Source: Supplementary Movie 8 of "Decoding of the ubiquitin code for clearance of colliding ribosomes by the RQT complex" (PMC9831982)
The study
The authors work on the yeast RQT complex, which acts on collided ribosomes in ribosome-associated quality control. It is made of the RNA helicase Slh1, the ubiquitin-binding protein Cue3 and the zinc-finger protein Rqt4. They combine biochemistry with high-speed atomic force microscopy (HS-AFM), which scans single unlabelled molecules in liquid with a fine tip.

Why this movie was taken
It shows the three-protein complex, after separate movies of single proteins and two-protein complexes. The complex was purified from Saccharomyces cerevisiae, placed on mica and imaged in buffer at room temperature; the imaging protocol describes no added ribosomes or ubiquitin. There are no cells and no fluorescent markers: the orange colour is a height map, where brighter normally means taller. Single panel; the file opens with a text card reading "Frame rate: 10 fps" (0.1 s per frame), and image frames carry a clock in seconds, 28.6 s in the last one. The authors say they added arrows and labels for the molecules to their movies. No scale is given in the frames seen.

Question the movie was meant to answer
How are the parts of the complex arranged, and how does each behave over time?

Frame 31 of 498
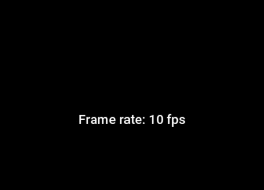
The RQT complex is a yeast rescue machine for ribosomes that have run into one another on a stalled mRNA. Other work shows that the E3 ligase Hel2 marks collided ribosomes with K63-linked ubiquitin chains on the small-subunit protein uS10. Cue3, through its CUE domain, and Rqt4 both bind these chains, which brings the complex to its target (PMC12583759). Slh1, a large Ski2-like helicase with two helicase cassettes, then uses ATP to pull the leading ribosome's subunits apart, probably by applying force to the mRNA (PMC9938168). In that ribosome-bound structure Rqt4's zinc finger packs against Slh1, while its N-terminal domain and Cue3's CUE domain are too mobile to be seen.

Here the purified complex lies on mica with no ribosome or ubiquitin described, so the experiment probes its intrinsic architecture and flexibility, not ribosome splitting. Slh1 should form the bulkiest, tallest part. My guess is that Cue3 and Rqt4 have mobile segments that could search for ubiquitin while tethered to it; the height maps should test this, although contact with mica may restrain them.

The complex's state is still unknown: this frame is only a text card, with no molecule in view. Its 10 fps rate means motions lasting tenths of a second or longer can be followed, while faster chain movements will blur or appear as jumps.

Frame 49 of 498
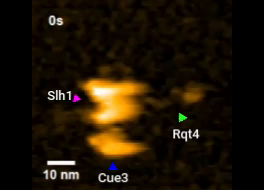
The RQT complex appears here as a tall Slh1 body with its two partners on different sides, so Cue3 and Rqt4 probably attach at separate sites. Slh1 is the tallest part, as expected of a large helicase. Its two higher peaks, joined by a lower saddle, could be its two helicase cassettes, though one scan cannot establish that.

Cue3 forms a lower mass close beside Slh1, its centre about 17 nm from Slh1's own and separated from it by a narrow dip. The small, low particle nearest the Rqt4 label is centred roughly 18 nm beyond Slh1's edge, with only faint traces between them. If it belongs to the complex, a thin, flexible segment probably tethers a small folded part of Rqt4. Such a chain barely rises above mica, so this frame cannot exclude a detached molecule; moving with Slh1 or repeatedly returning to it would support a tether. The ragged lateral edges of Slh1 and Cue3 may reflect movement during the scan, but this first time point (0 s) shows arrangement, not dynamics.

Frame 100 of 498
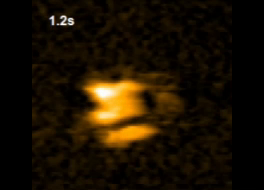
Slh1 holds its shape while both partners move around it, so the complex behaves as a stable helicase core with mobile attachments. Over 1.2 s its two peaks and the saddle between them barely shift, so the partners' movement is not drift of the whole complex.

Cue3 swings around one end of Slh1. It breaks into streaks from 0.1 to 0.3 s and again at 0.5 s, probably because it jumps between scan lines, then settles closer, tilting one way at 0.8 s and the other at 1.2 s. Its centre ends about 7 nm from where it began, still next to the same end of Slh1, as expected for a flexible joint.

Rqt4 first reaches out and then folds in. The low particle assigned to it stretches away until its tip lies nearly 30 nm beyond Slh1's edge at 0.2 s, is drawn back against Slh1's flank by 0.5 s, and stays on that side, changing shape. Faint material leads to it from Slh1's corner at 0.4 s. This favours a flexible tether, though one return cannot exclude a loose molecule. Thermal motion probably suffices; such mobility could help the ubiquitin-binding parts search for chains, which this movie does not test.

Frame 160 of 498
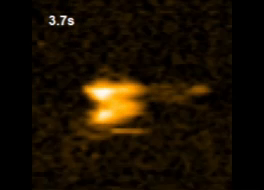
Slh1 still acts as a stable anchor while both partners swing on flexible attachments. Its two-peaked outline largely persists, apart from a brief sideways bulge of one peak at 2.4 s, which may be Cue3 pressed against it.

Cue3 keeps switching between compact and smeared forms from one scan to the next. It is a thin streak at 2.0 s, a solid mass on a curved neck at 2.2 s, streaked again at 2.7 s, and a compact mass farther out at 2.8 s, joined to Slh1 by a lower neck that may be part of its flexible linker. The extra patch at 2.8 and 3.2 s may be Cue3 caught twice as it jumped between scan lines, or a second mobile segment. After another compact spell at 3.3-3.5 s, its new streak at 3.7 s therefore probably means rapid motion, not dissociation.

The Rqt4 particle stays near Slh1 until about 2.8 s, appears as two spots at 3.2 s, then lies about 20 nm beyond Slh1's edge at 3.7 s, roughly one Slh1 width. A faint, low band now spans most of the gap, strengthening the tether interpretation, as does its earlier return. Disordered chains moving thermally would explain this wide reach without ATP.

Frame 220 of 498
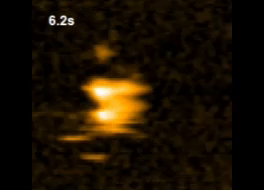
Rqt4 now behaves like a small folded part on a long, flexible tether rooted in Slh1. From 3.7 to 6.2 s its low particle sweeps from Slh1's flank around to the end opposite Cue3, swinging partly back at 5.7 s. Faint material repeatedly leads back to the same corner of Slh1, probably near the attachment point. So Rqt4 is not confined to one side, and a pivoting path with reversals fits tethered thermal motion better than a loose molecule.

Cue3 can also reach far. At 4.8 s a compact mass, probably Cue3, lies about 29 nm from Slh1's centre, joined to it by faint, low material; one scan later, at 4.9 s, Cue3 is back beside Slh1's end, and by 5.3 s it is compact on the other side. A return within about 0.1 s means that it stayed attached, and that its earlier streaks did not mean loss. The new streaks at 6.2 s probably mean rapid hopping again.

Slh1 stays put. Its peak nearest Cue3 looks lower in single scans at 4.2 and 4.4 s but is full height in neighbouring scans, so this is a flicker, from brief flexing or a scan disturbance, not a lasting change. The partners show no obvious coordination, consistent with separate attachments.

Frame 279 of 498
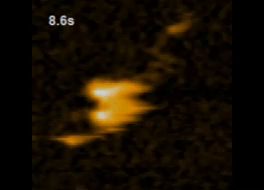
Rqt4's tether now shows itself most clearly, as a thin chain running from its small folded part back to the same corner of Slh1, and it goes through repeated rounds of stretching and collapse. The particle first swings back across Slh1's end between 6.4 and 6.6 s. It stretches to about 23 nm from the corner at 7.1-7.2 s, crumples back at 7.3-7.4 s, is close to the corner at 7.8 s, and extends again to about 25 nm by 8.3 s, where it stays through 8.6 s as the chain goes from nearly straight to kinked. Collapse and extension around a fixed root are what a disordered chain would do under thermal motion. They make a detached molecule unlikely, though weak sticking to mica may set the pace.

Cue3 keeps crossing Slh1's other end: out to one side at 7.0 s, across at 7.4 s, streaked at 7.8 s, tucked in at 8.2 s, then out again at 8.6 s. Its abruptly cut edges suggest jumps within single scans.

Slh1 remains the anchor, with both peaks in place; their small scan-to-scan changes do not follow Cue3's position. The final overall dimming also affects the clock, so it is not height loss.

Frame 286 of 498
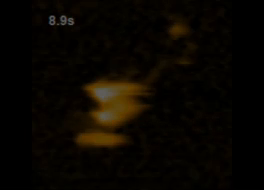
Rqt4's tether changes shape within a tenth of a second while both of its ends stay nearly fixed, as expected of a disordered chain flexing under thermal motion. The chain is kinked at 8.6 s, nearly straight at 8.7–8.8 s, then bowed to the opposite side at 8.9 s, still leading from the same corner of Slh1. Its small folded part hardly moves, so it is probably held briefly by mica while the lighter chain fluctuates. Faint material beyond that part at 8.6–8.7 s could be another flexible segment, but it is close to background.

Cue3 moves faster. It swings in from the side to a compact mass under Slh1's end by 8.7 s, connects through a broad neck at 8.8 s, and is a flat bar across a low gap at 8.9 s. The neck therefore need not be a fixed contact; a thin linker could go unresolved.

Slh1 keeps both peaks as Cue3 moves. The dimming includes the clock, so it is not height loss.

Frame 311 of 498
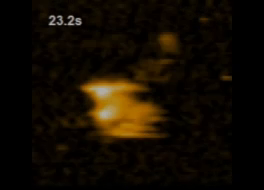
The RQT complex still has the same architecture after a cut of about 13.5 s in the footage, with Slh1 as the anchor and mobile partners around it. The view fades out at 9.2 s and in again at 22.7 s with Slh1's two peaks in nearly the same places, so this is probably the same molecule, although its motion in between is not shown.

Cue3 has moved toward the flank on which Rqt4 is rooted. At 22.8 s it is probably the elongated mass reaching past Slh1's end on that side, with streaks beside it. By 23.0 s it has drawn in to a broad lobe, most likely Cue3 folded against the helicase, though a bulge of Slh1 itself cannot be excluded. By 23.2 s the lobe has frayed into streaks and is sharply cut off, consistent with Cue3 hopping again. Close contact therefore seems brief, not a locked state.

Rqt4's chain arcs out from its usual corner at 22.8 s, its folded part lies near that corner at 23.0 s and farther out by 23.2 s, with faint, patchy material between, as a flexible tether would allow. Its persistence across the cut further weakens the loose-molecule reading. The brightening includes the clock, so it is not height gain.

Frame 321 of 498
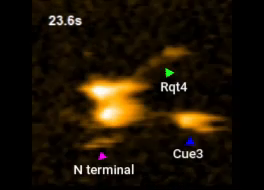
Cue3 swings far out from Slh1's flank, so its linker, or the part of Slh1 that carries it, must be long and flexible. After frayed contact at 23.2-23.3 s, Cue3 probably forms the elongated mass beside Slh1's end at 23.4-23.5 s, about 15 nm from Slh1's centre. By 23.6 s it lies about 32 nm from that centre, joined only by a faint, low strand, which is probably an extended flexible segment. Covering about 20 nm in roughly 0.1 s fits thermal motion, and the reach matches the brief excursion at 4.8 s, this time on the other side.

The authors' label reveals a third mobile part, an N-terminal segment, seen as low streaks past the end of the helicase. It is very probably Slh1's: in companion movies Slh1 alone shows a low, mobile lump beside its core, which is absent when its N-terminus is deleted. Some masses and streaks I assigned to Cue3 alone may therefore have included this arm. In the human counterpart, the helicase's N-terminal region binds the Cue3 homologue (PMC7608686); whether this arm carries Cue3 is not resolved here.

Rqt4's tether varies from patchy to a nearly continuous chain from the same corner, while Slh1's two peaks stay fixed. Rqt4 and Cue3 can thus extend simultaneously, probably widening the complex's search for ubiquitin.

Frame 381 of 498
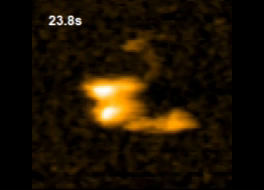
Slh1's N-terminal arm now probably swings around and lies between the helicase core and Cue3. At 23.6 s, low streaks past Slh1's end marked the arm, while only a faint strand led to Cue3. By 23.7 s the labelled spot is empty and a thicker, lumpy band joins Slh1 to Cue3; by 23.8 s it is a continuous bridge. This fits the human counterpart, where the helicase's N-terminal region holds the Cue3 homologue, although Cue3's own linker or overlapping mobile parts could also form the bridge. It is taller than Rqt4's chain, so it probably contains some folded protein. The sharp bright line at 23.7 s is probably a momentary jump or tip disturbance.

Rqt4's tether bends independently. Its outward path becomes patchy at 23.7 s, then hooks back by 23.8 s, carrying the folded part above Slh1's far end while its base stays near the same corner. Slh1's two peaks hold, so these rearrangements need no large change in the core.

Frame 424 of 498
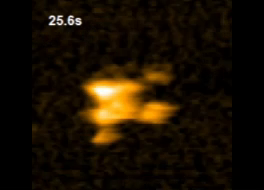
Cue3 is drawn back in as its link to Slh1 collapses, so the extended bridge was one passing shape of a flexible connection. At 24.1 s the bridge has become a stub on Slh1 and a compact round Cue3 across a low gap. Cue3 stretches out once more at 24.2 s, touches Slh1's flank at 24.3 s, and then mostly stays close along it, parting briefly at 24.6 s and pressed against it around 25.3 s.

A separate small lump appears at Slh1's end at 24.7 s and is present in most scans afterward, moving from the Cue3-facing corner toward the opposite one by 25.6 s. It is probably Slh1's N-terminal arm, freed from the bridge: at 25.2 s it and a complete, round Cue3 lie side by side in overlapping scan rows, which one molecule caught twice would not easily produce.

Rqt4 swings from above Slh1's far end to the Cue3-facing side by 24.2 s, folds in close to its root at 24.6-24.7 s, then hovers there, with no lasting contact with Cue3. Slh1's peak nearest Cue3 becomes lower at 25.5-25.6 s, perhaps a local flexing of the core.

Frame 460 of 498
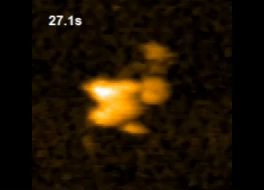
Slh1's N-terminal arm swings back and forth across the end of the helicase, independently of Cue3. A lump at Slh1's end moves from the corner away from Cue3 at 25.8-25.9 s, through a bulge against the end at 26.1-26.4 s, to the Cue3-facing corner at 26.5-26.6 s. It falls back to the middle at 26.7-26.9 s and reaches the Cue3-facing corner again at 27.1 s. It persists while Cue3 is a complete, round mass elsewhere, so it is a distinct part.

Cue3 swings away from Slh1's flank at 25.8-26.1 s over a faint link, rejoins by a narrow neck at 26.3 s and merges with the flank at 26.8 s. By 27.1 s it is round again, beside the half of Slh1 nearer Rqt4's root. With the lump far from that neck, Cue3's own linker looks a better candidate for the connection, though a thin stretch of the arm could still hold it.

Rqt4 hovers near its root until about 26.2 s, then extends along its faint chain. At 27.1 s it lies just beyond Cue3 with low material between them, perhaps only chance proximity.

Slh1 remains the anchor, but its peak nearest the arm stays lower through this whole interval while the saddle between the peaks keeps its height. This is a sustained local change, perhaps that cassette tilting.

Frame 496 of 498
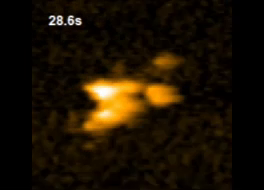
The RQT complex ends as it began, with a steady Slh1 anchor and three parts that move separately. Slh1's probable N-terminal arm keeps reversing: its lump leaves the Cue3-facing corner at 27.1 s for Slh1's end at 27.2 s, swings partly back at 27.4-27.5 s, then moves to the opposite corner by 27.9 s and merges with the core there by 28.3-28.6 s. These reversals favour a tethered arm moving thermally.

Cue3 has become much less mobile. It stays beside the half of Slh1 nearer Rqt4's root, its centre kept within about 3 nm from 27.1 to 28.6 s, whereas earlier it moved up to about 20 nm between scans. It merges with Slh1 at 27.3 s, stretches out at 27.8 s and touches again at 28.1 s. At 27.2, 27.6 and 28.3 s it meets Slh1 along two paths around a low gap, perhaps a linker plus a weak second contact, and the gap widens by 28.6 s. Sticking to mica could also hold it. With the lump far away, only an unresolved stretch of the arm could tether Cue3 here.

Rqt4 mostly stays extended on its patchy chain, without lasting contact with Cue3. Slh1's lower peak regains its height at 28.3-28.6 s, after about 2.7 s, so its lowering was reversible; the recovery comes as the arm merges with the core, which may be coincidence. Such independent reach could help find ubiquitin, but that remains untested here.

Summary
The RQT complex behaves as a steady Slh1 core carrying mobile attachments. Slh1 keeps two tall peaks, possibly its helicase cassettes, in nearly the same places throughout, so the other motions are not drift of the whole complex. From 0 to 9.2 s, Cue3 crosses back and forth around one end of Slh1, often streaking as it jumps between scan lines, and once, at 4.8 s, reaches about 29 nm from Slh1's centre. Rqt4's small folded part sweeps around the opposite end on a thin chain that leads back to one corner of Slh1 and repeatedly stretches to about 25 nm and collapses.

The footage resumes at 22.7 s. Cue3 reaches about 32 nm out at 23.6 s, along a link that may include Slh1's N-terminal arm, and is back in contact with the flank at 24.3 s. A separate lump, probably that arm, appears at 24.7 s and swings back and forth across Slh1's end until 28.6 s. Cue3 settles beside the half of Slh1 nearer Rqt4's root from 26.8 s, with Rqt4 mostly extended.

Thermal motion probably suffices. Both partners bind K63-linked ubiquitin chains on collided ribosomes (PMC12583759), so such reach could help find them, but neither is described here.

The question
The movie answers the question partly. Slh1 is the central, stable part, and Cue3 and Rqt4 appear to attach to it separately and move without obvious coordination. Rqt4's tethered arrangement is clearest: the chain and its constant root show at 8.3–9.0 s and again at 23.8 s. Cue3's mobility is also clear from the streak at 3.7 s, the bar at 8.9 s, the distant masses at 4.8 and 23.6 s and the round body at 28.6 s. The N-terminal arm is a third mobile part; companion movies support its identity, because Slh1 alone shows a mobile lump that is absent when the N-terminus is deleted.

Cue3's attachment point is unresolved, because its linker and the arm can overlap. The human homologues join through the helicase's N-terminal region (PMC7608686), but in ribosome-bound yeast RQT that contact is not seen and Cue3's N-terminal domain sits between the two cassettes (PMC9938168). Identities rest on the authors' labels, and this is probably one molecule, with about 13.5 s missing and possible mica contact effects.

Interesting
First, Slh1's peak nearest the arm stays lower from 25.5 to 28.2 s, then recovers, while the saddle between the peaks does not change. Earlier dips, at 4.2 and 4.4 s, last single scans. One cassette may tilt, though tip contact or the arm's position could contribute; the other peak is at the top of the display range, so small changes in it could not be seen. The lowering is clear, its cause is not. Raw height traces of both peaks, from Slh1 with and without its N-terminus and with ATP analogues, would test it.

Second, Cue3 moves from Slh1's end to its flank and then stays within about 3 nm for almost 2 s, meeting the core along two paths at 27.2, 27.6 and 28.3 s. It may have a weak second docking site as well as its tether, perhaps related to the site between the cassettes in the ribosome-bound structure. The relocation is clear, but docking is uncertain because mica could also hold it. Crosslinking mass spectrometry, then mutating the contact or deleting the N-terminal arm, could test this.

Third, Rqt4 and Cue3 come close at 27.1 s without lasting contact. Independent arms could grip one ubiquitin chain together. Their separate motion looks fairly secure, but the function is a guess. Adding K63-linked chains during HS-AFM, with ubiquitin-binding mutants as controls, would show whether the arms converge.

